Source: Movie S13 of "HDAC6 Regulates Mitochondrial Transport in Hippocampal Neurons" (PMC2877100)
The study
The authors film mitochondria in the axons of cultured hippocampal neurons (rat cultures are named in the methods) and test whether the deacetylase HDAC6 and the Akt-GSK3β signalling pathway have a role in their transport, using drugs added to the dish.

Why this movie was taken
It is the untreated hour of a three-part series (one hour before, first hour after and second hour after adding SB216763, a GSK3β inhibitor). No drug is present here. Mitochondria are labelled with MitoTurboRFP, delivered by lentivirus (red). Single-panel wide-field fluorescence time-lapse, 63x oil objective, 37 °C, one frame every 10 s; the printed clock runs from 00:00:00 to 00:59:49 (h:min:s). The blue line is an overlay that the paper does not explain; it may be the path traced for a kymograph. No scale bar is given, and the direction of the cell body is not stated.

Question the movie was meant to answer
How do mitochondria in these axons behave over one hour before the drug is added: which move, which stay in place, in which direction and how fast?

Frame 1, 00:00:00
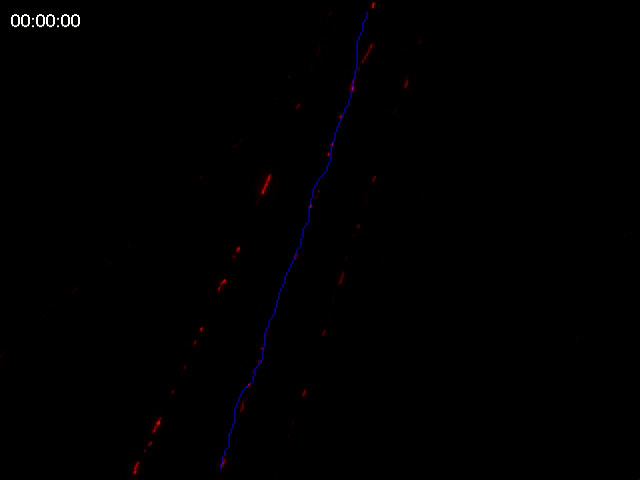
Three or more roughly parallel axons of cultured hippocampal neurons cross this field, but only their mitochondria are visible, because MitoTurboRFP marks these organelles and leaves the axon itself dark. Each axon shows up as a file of separate mitochondria with long gaps between them, mostly short rods or dots, plus one long, bright rod lying along its axon. The dimmer files may belong to neurons expressing less of the label or lie slightly out of focus.

From other work, axonal mitochondria supply ATP and buffer calcium locally. Kinesin-1, linked through Miro and Milton/TRAK adaptors, carries them along microtubules toward the axon tip, while dynein carries them back to the cell body. Many stay docked for long periods, held by anchors such as syntaphilin. GSK3β and the tubulin deacetylase HDAC6 could shift this balance by acting on motors, adaptors or the microtubule track, which is what the study tests. This untreated hour provides the baseline for the GSK3β inhibitor.

At time zero the mitochondria are spread along the axons rather than piled up, a distribution compatible with healthy transport. A single frame cannot tell moving from docked organelles, and without knowing where the cell body lies, any later movement cannot be called anterograde or retrograde.

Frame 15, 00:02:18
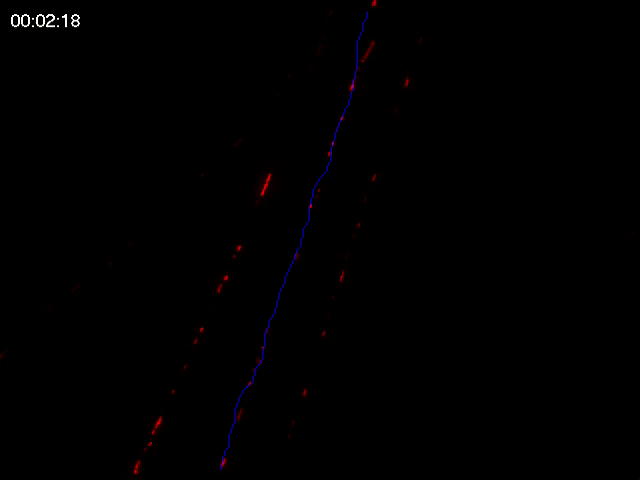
One small mitochondrion makes a directed run along its axon while most of its neighbours stay put. It starts in the gap beyond the long bright rod and heads straight for it, covering about three rod-lengths in 68 s. Its pace is uneven, fastest in the first 18 s, slower over the next 30 s, then quicker again, which suits a motor-driven organelle that pauses or loses grip on its microtubule. Kinesin or dynein could be pulling, since the cell body's direction is unknown.

By 1:30 it can no longer be told apart from the rod, whose far end reaches slightly further by 2:18. It may have docked, fused or begun passing alongside; overlap in wide-field images cannot separate these.

Further along the same file, a short rod resolves into two separate dots, through fission or two touching mitochondria parting. Beside the traced axon, one dim mitochondrion creeps a little in the runner's direction. The many that hold position are probably docked, though two minutes is too short to exclude long pauses.

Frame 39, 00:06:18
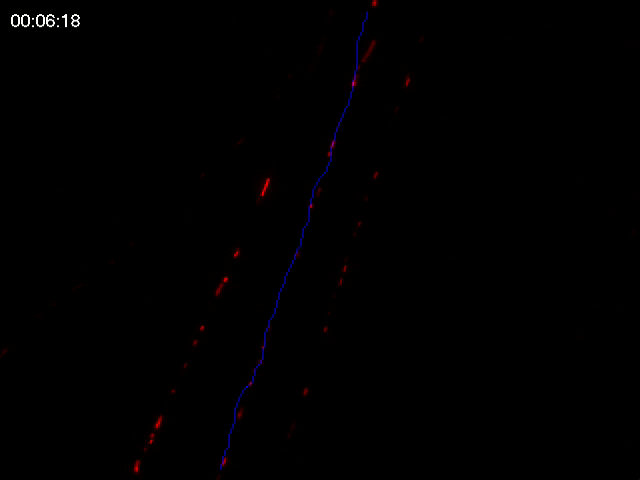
Two small mitochondria travel during these four minutes, one on each of two axons, while most others hold their places. The first runner emerges from the far end of the rod by about 3:38, creeps beside it at only half a rod-length per minute, then from about 4:48 runs at roughly three rod-lengths per minute. It reaches the next short mitochondria around 5:38, passes them without stopping and is crossing the following pair at 6:18. That sequence fits cargo sliding past the rod, slowed by contact or crowding, rather than lasting docking or fusion, though a fragment shed by the rod cannot be excluded.

On the traced axon, a mitochondrion barely moves until 3:38, then advances the same way by little more than one rod-length, slowing as it meets a stationary neighbour between 5:00 and 5:38. This delayed start suggests motors engaging or an anchor releasing, for a short relocation. Shared heading does not establish shared polarity between axons.

In the neighbouring file, a short rod lengthens and becomes two by 5:00, remaining separate at 6:18: probably fission, or two overlapping organelles parting.

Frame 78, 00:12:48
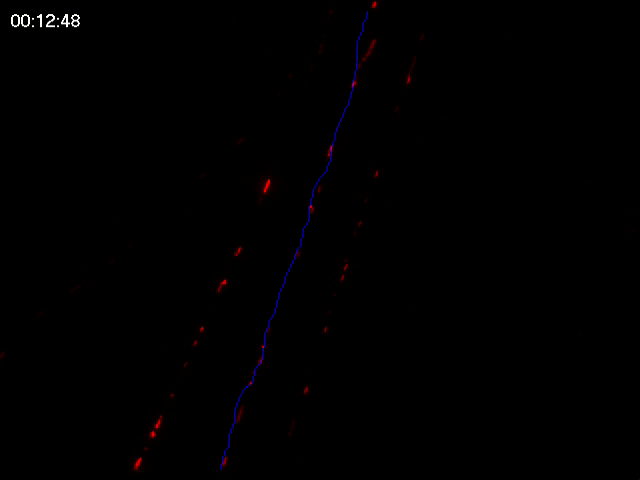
The mitochondrion that passed the rod keeps threading through a row of docked residents. It crosses the gap after the second pair at two to three rod-lengths per minute, then averages about one per minute from 7:00, with halts beside residents, the longest from about 8:18 to 9:08. It merges optically with the bright cluster just after 11:00. Its variable pace suggests that motors detach or that crowding holds it up. The residents stay in place, so docking appears to be set per organelle, not by a general block of the track.

The traced axon carries faster traffic, in both directions. One mitochondrion enters at 11:08 with the same heading and passes about ten rod-lengths of axon by 12:48. Another runs the opposite way from 11:00 and appears to stop over a resident by 11:38, which stays brighter. Axonal microtubules in other work share one polarity, plus ends toward the tip (PMC7531239), so kinesin probably drives one heading and dynein the other; which is which stays unknown.

The long rod shortens by about a fifth, mostly at its leading end, by contraction or loss of an overlapped neighbour. A thin, dim mitochondrion enters the far file.

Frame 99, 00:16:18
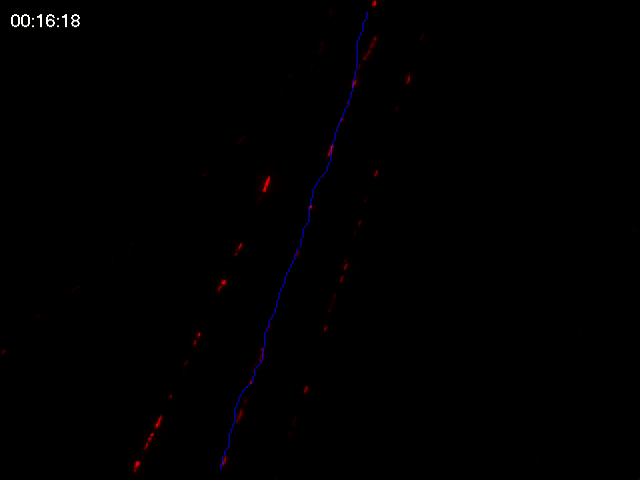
Long-distance transport runs in both directions on the traced axon, against a mostly docked population. The mitochondrion that entered at 11:08 reaches the opposite end by 14:38. A second enters around 14:00 with the same heading and covers about eight starting rod-lengths between 15:08 and 16:18, more than twice the first runner's best pace, suggesting sustained motor engagement. A smaller one runs the opposite way from 14:30, passes it beside a resident around 15:10 and is near the far end by 16:18, at almost six rod-lengths per minute. A resident that had held its place also creeps about one rod-length in this reverse heading and leaves its spot by 15:38, so docking is reversible.

In the far file, the thin, dim mitochondrion passes its resident by 13:18 and crosses the next ones at four to five rod-lengths per minute, then pauses in the gap beyond them from 15:38 to 16:18.

Slower rearrangements continue. On the traced axon, two dots draw together into one streak by 15:08, through contact, overlap or fusion. On the rod's axon, one dot creeps toward its neighbour, and a member of the bright cluster resolves into a string, perhaps as recently arrived cargo works through.

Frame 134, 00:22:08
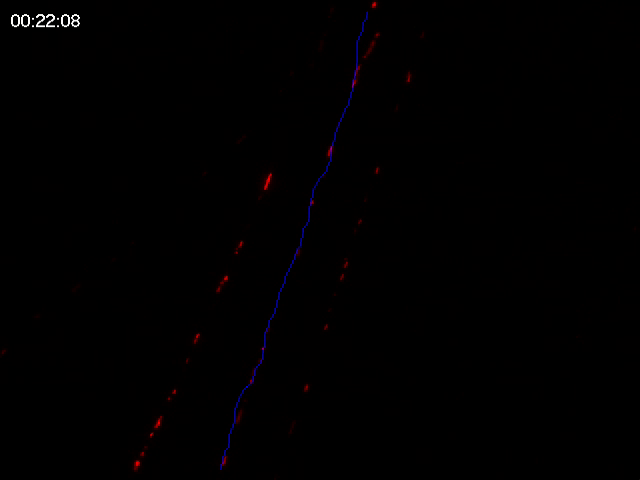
Mitochondria now pass each other in opposite directions on the traced axon. Two leave a resident group after about 18:18 in the reverse heading, a small one and a longer, thin one about as long as the bright rod. The thin one travels at eight to nine rod-lengths per minute from 19:00 and exits by about 20:48. Between 19:30 and 19:50 it crosses a mitochondrion travelling the other way, which enters around 18:30 and traverses the whole visible axon by 21:28. Another forward runner enters as that one leaves. Opposite runs share one narrow track without stopping, probably on separate microtubules within one axon, though two tightly bundled axons would look similar.

The rod's axon also shows reverse traffic. A small mitochondrion leaves the bright cluster, stands short of a single resident at 21:08, and has passed it by 22:08, at about one rod-length per minute. Meanwhile a dot leaves the cluster's string in the forward direction.

In the far file, the thin mitochondrion's pause proves brief: it resumes by 17:00, passes further residents at two to three rod-lengths per minute and leaves around 19:50. Most others stay docked.

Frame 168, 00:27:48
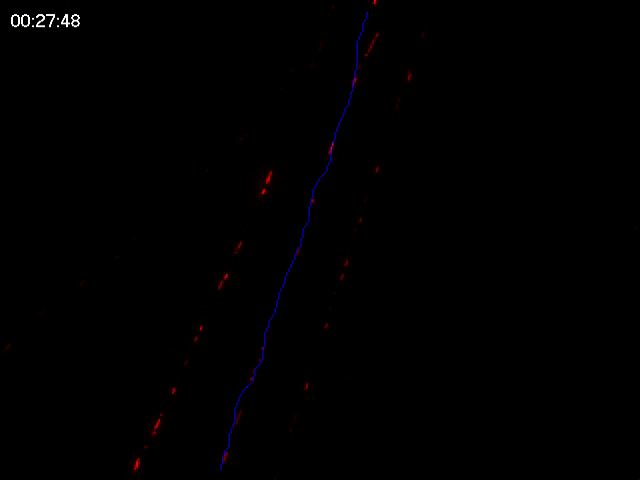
The long bright rod, a fixture so far, now probably divides. A notch is visible near the end facing the cluster, and between 25:20 and 25:30 a bright piece separates there. It nearly touches again around 26:38 to 26:48, then stands clear at 27:48, leaving the rod about a third shorter. Because the parts add up to the old rod and are similarly bright, fission driven by Drp1 (known from other work) fits better than dim cargo leaving, though an overlapped neighbour parting remains possible.

On the traced axon, the forward runner that has just entered crosses the whole visible length by about 27:28, at three to four rod-lengths per minute, while the residents it passes stay put. In the far file, another mitochondrion enters at 25:20 with the same heading, halts beside the first bright resident, and has moved on by 27:40.

The reverse runner on the rod's axon stops less than one rod-length beyond its resident, then turns back from about 24:00. The two close into one streak by 25:30 and stay so, through contact or fusion. Its motors evidently do not hold one direction.

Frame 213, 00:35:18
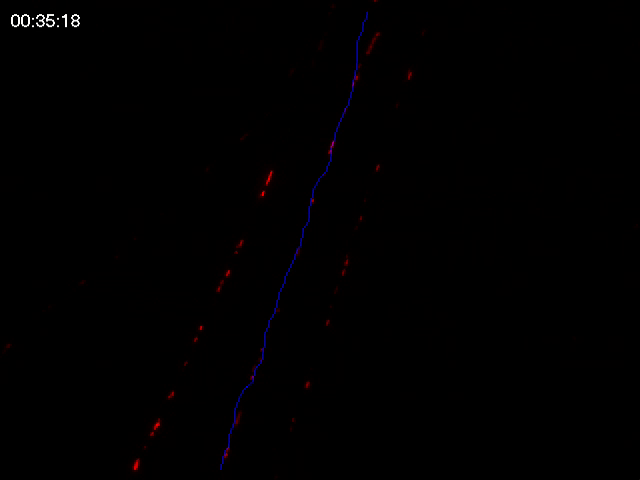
Forward transport is frequent during these seven and a half minutes although most mitochondria stay docked. On the traced axon, one mitochondrion crosses nearly the whole visible length between 30:05 and 32:58, at seven to eight rod-lengths per minute and almost without pause. A second enters around 31:48, waits near its entry and moves slowly until 33:48, then covers about seven rod-lengths between 34:08 and 35:18. A third enters by 34:38. Their different pace on one axon suggests that motor engagement varies from organelle to organelle.

In the far file, the mitochondrion that entered at 25:20 makes a slow, continuous run past several residents, at one to two rod-lengths per minute. It stops beside a dim resident around 33:48 and is still there at 35:18.

The piece cut from the long rod shifts nearer and farther but stands clear at 35:18, never lastingly rejoining. Two halves moving independently strengthen the fission reading, although a parted neighbour is not excluded. Dividing does not by itself send the piece off, so it is probably tethered for now.

On the rod's axon, one short neighbour resolves into two dots, by fission or parting.

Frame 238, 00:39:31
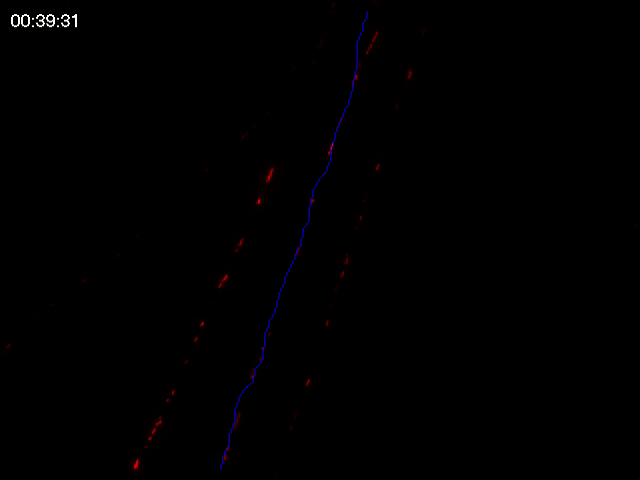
The piece cut from the long rod now starts to move away on its own. It shifts toward the cluster, mostly before 36:39, edges back by 38:09, then advances again. Its gap from the rod widens from less than half of the rod's present length to roughly one length, helped by a slight rod shift the other way. Clearly independent movement of two bright parts fits completed fission, though a parted neighbour remains possible. The piece's back-and-forth suggests weak or competing kinesin and dynein pulls, or a loose tether, rather than a sustained run.

Forward runs continue on the traced axon at unequal speeds. The third recent arrival pauses briefly, then covers about eleven starting rod-lengths between 35:18 and 37:28. Another enters around 36:58 and manages only about two per minute, still short of the first large resident pair at 39:31. In the far file, the mitochondrion that stopped at 33:48 stays beside its dim resident throughout, so a long run can end in a halt of many minutes.

Between rod and cluster, two short mitochondria close up into one streak by 38:49, through contact, overlap or fusion, and a resident nearer the cluster resolves into two dots.

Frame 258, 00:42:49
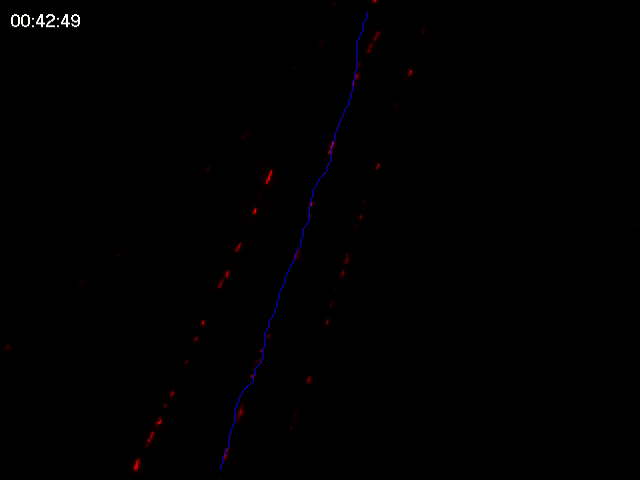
Fast, long-range transport continues on the traced axon, with two mitochondria in file. The leader, near the far end at 40:01, passes successive residents, overlapping one at 41:39 so that it briefly brightens, and is beyond the middle of the axon by 42:09. It covers about 18 starting rod-lengths in 168 s, nearly steadily and with the earlier heading, which suggests motors staying engaged while residents remain in place. A second follows a few rod-lengths behind, with short halts. A fainter one runs the opposite way meanwhile, from about 39:40 to 41:00.

The piece cut from the long rod drifts farther toward the cluster, in nearly equal parts before and after 40:39, then stops around 42:00. Its gap from the rod widens to about two of the rod's present lengths, although the rod shifts slightly the same way. Without reversals this time, one motor type probably prevails, but weakly or against a tether.

In the far file, the halted mitochondrion starts creeping forward again after about 40:00. Between piece and cluster, one streak opens into two, looks joined at 42:19 and opens again, favouring contact over fusion.

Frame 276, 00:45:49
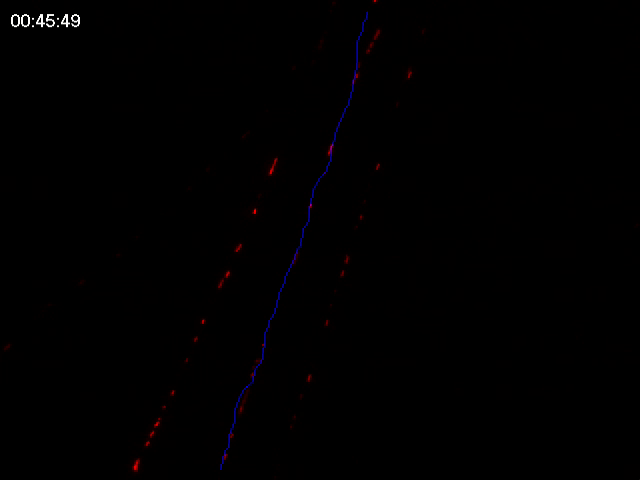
The long rod itself now moves, heading away from the piece it probably shed. It covers roughly three-quarters of its length in three minutes, about half of that by 43:20 and the rest by slower creeping. Its leading end advances more than its trailing end, so it finishes slightly longer. That suggests motors pulling near the front while the rear drags or stays loosely tethered. The piece hardly moves, so their gap widens to just over two rod-lengths because the rod leaves. A long-docked mitochondrion can thus be re-mobilised without any drug.

On the traced axon, the fast runner passes the last residents and leaves around 43:30, with the second still following. A small mitochondrion runs the opposite way, passing several residents and nearing the far end by 44:10, at six to seven starting rod-lengths per minute. Two residents also stir: a mid-axon one stretches in the forward heading, and a broad one farther along sends out a dim extension in reverse, so opposite pulls act on neighbours on one axon.

In the far file, the mitochondrion that crept after its long halt runs again, at about two starting rod-lengths per minute. The cluster spreads into separate dots.

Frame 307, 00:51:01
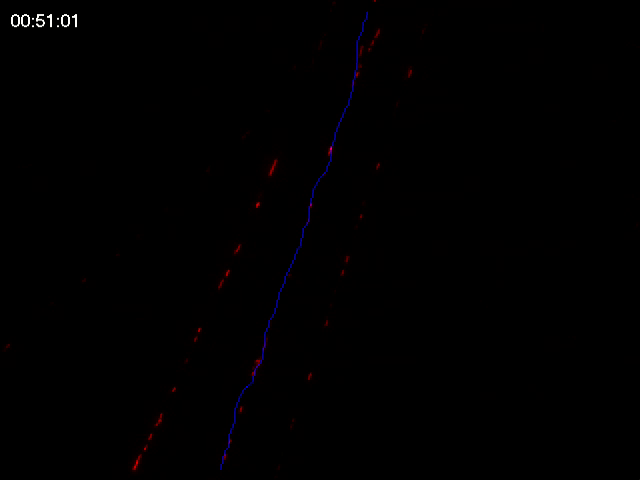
A long-docked mitochondrion is released on the traced axon. The dim mid-axon resident, which had held its place since the start, leaves around 46:38 and makes a slow, sustained run with the usual heading, covering five to six rod-lengths and reaching the next resident by 51:01. A faster mitochondrion enters around 48:40, travels at eight or so starting rod-lengths per minute and overtakes it around 50:50. Speed therefore depends on the organelle, probably through its motors or remaining tethers, not on the track alone. The broad resident's dim extension meanwhile separates in the reverse heading and reaches the neighbouring group by 47:30, while its bright core stays: fission, or two overlapping organelles parting.

The rod's own re-mobilisation proves brief: it wobbles but ends nearly where it was at 45:49. The piece holds still until about 50:40, then steps back toward the rod by about 0.4 rod-length by 51:01. This reversal again suggests competing kinesin and dynein, or elastic recoil of a tether.

Between piece and cluster, one dot moves to its neighbour around 49:10, then partly retreats, and the nearby pair closes into a streak and reopens. Both favour transient contact over lasting fusion.

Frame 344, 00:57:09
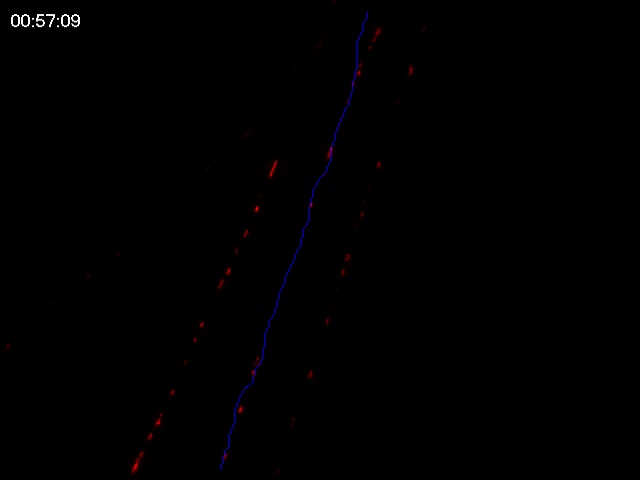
A mitochondrion that has repeatedly touched its neighbour now breaks away, reverses and stalls. Between the piece and the cluster, the streak opens by 52:01: its brighter member heads toward the piece while the dim partner stays behind. It covers about one and a half rod-lengths in under two minutes, backs up by more than half a rod-length by 54:01, then lingers. Such a clean departure supports transient contact over fusion, and the reversal suggests that the dominant motor switched or that a tether pulled it back.

The piece also changes direction, edging toward the rod by 52:01 and back toward the cluster by 55:09, which fits competing motors or a loose tether. The rod scarcely moves.

The traced axon carries one of the fastest runs of the hour. A mitochondrion that entered at 50:50 passes every resident and leaves by about 53:20, averaging nine to ten starting rod-lengths per minute. The slow, newly released mitochondrion resumes beyond the next resident group after 52:40 and leaves around 54:40, so its release is lasting. Near the end of its path another resident steps the opposite way around 54:00 and closes on the one behind it. Traffic then thins, and most others remain docked.

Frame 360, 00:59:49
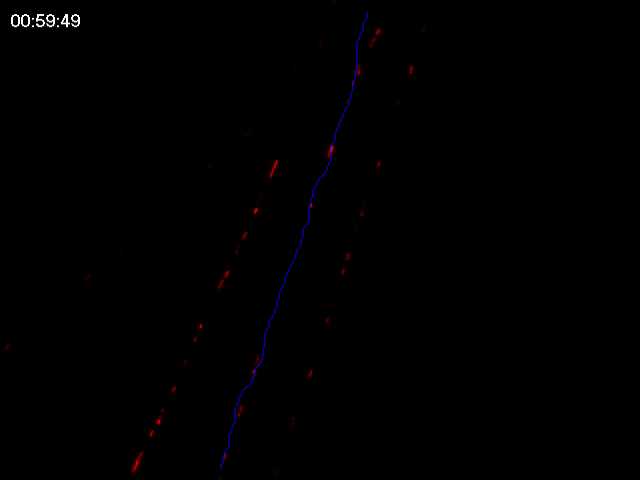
The untreated hour closes with most mitochondria docked and one fast run on the traced axon. A mitochondrion enters near that axon's far end around 59:01, passes the first residents, which stretch into a streak at 59:19, and reaches the next large resident by 59:49. It covers about six starting rod-lengths in 50 s with the usual heading, near the pace of the 40-minute runner, so strong motor engagement still occurs late in the hour.

On the rod's axon, the piece steps toward the rod by 59:01 and returns by 59:49, moving about a fifth of a rod-length. This fits a loose tether or competing motors. A mitochondrion between the piece and the cluster closes on its neighbour without merging, and dots in the cluster join into a streak, through contact or fusion.

The baseline therefore combines many docked organelles, some of which were released during the hour, with repeated runs at very different speeds. Most share one heading, but several run the opposite way on the same axons. Which heading is anterograde remains unknown.

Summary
Axonal mitochondria in this untreated culture form a mostly docked population, with small organelles repeatedly travelling past. In other work, kinesin-1 and dynein move them along microtubules and anchors such as syntaphilin hold them. Which acts on each organelle here is inferred.

One mitochondrion can be followed past the long rod and a whole row of residents from 00:00 to about 11:00. The traced axon is busiest: about a dozen forward runs cross part or all of it, and several organelles run in reverse, including two that meet a forward runner around 19:40. Residents are usually left in place, so docking appears to be set for each organelle. It is also reversible: a resident docked for about 45 minutes departs around 46:38 and leaves the field.

The long rod probably divides between 25:20 and 25:30. Its smaller piece starts moving away after 35:18, with several reversals, and the rod itself moves the opposite way between 42:49 and 45:49, then nearly stops. Elsewhere, neighbours repeatedly merge optically and separate, which often favours contact over lasting fusion; brief fusion followed by fission, reported in fly axons (PMC4705540), could look similar. No drug is present, so this variability is the baseline.

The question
The movie answers much of it. Most residents keep their order and approximate place, as 00:00, 12:48, 35:18 and 59:49 show, although several files drift slowly together. The movers are mainly small organelles, plus the rod and its piece late on and a few released residents. Most runs head from the rod toward the cluster, or the same way on other axons. Reverse runs are a minority but not rare: clear examples on the traced axon are at 14:30–16:50, 18:20–20:45 and 42:40–44:10, with a slower one on the rod's axon at 21:08–22:08. Whether either heading is anterograde cannot be known without the cell body.

Speeds range from about one to ten of the rod's starting lengths per minute, and single organelles pause, resume and change pace. The runs at 40:01–42:49 and 50:50–53:20, followed in successive frames, show the fast end best. Absolute speeds need a scale, and drug effects need the companion movies.

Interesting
First, residents in the far file and the dim files shift together by roughly half to one original rod-length over the hour, opposite to most runs, while many on the rod's axon barely shift. The relative displacement is fairly certain. It could reflect axons stretching or sliding, or field drift partly offset by slow transport on the rod's axon. Fixed beads plus axon-membrane and microtubule labels would separate these.

Second, the rod probably divides about ten minutes before its piece begins to move off and seventeen before the rod does, so fission may permit movement without triggering it. Confidence is moderate, since a touching neighbour could look similar. Matrix photoactivation before division, with Drp1 imaging or inhibition, would test this.

Third, on one axon a newly released resident runs slowly and is overtaken by a far faster mitochondrion around 50:50, while others run the opposite way at other times. The speed difference is certain, its cause is not: fewer engaged motors, a lingering tether or greater organelle size could each explain it. Two bundled axons would weaken the comparison, so an axon-membrane label with kinesin, dynein and syntaphilin perturbations would be needed.

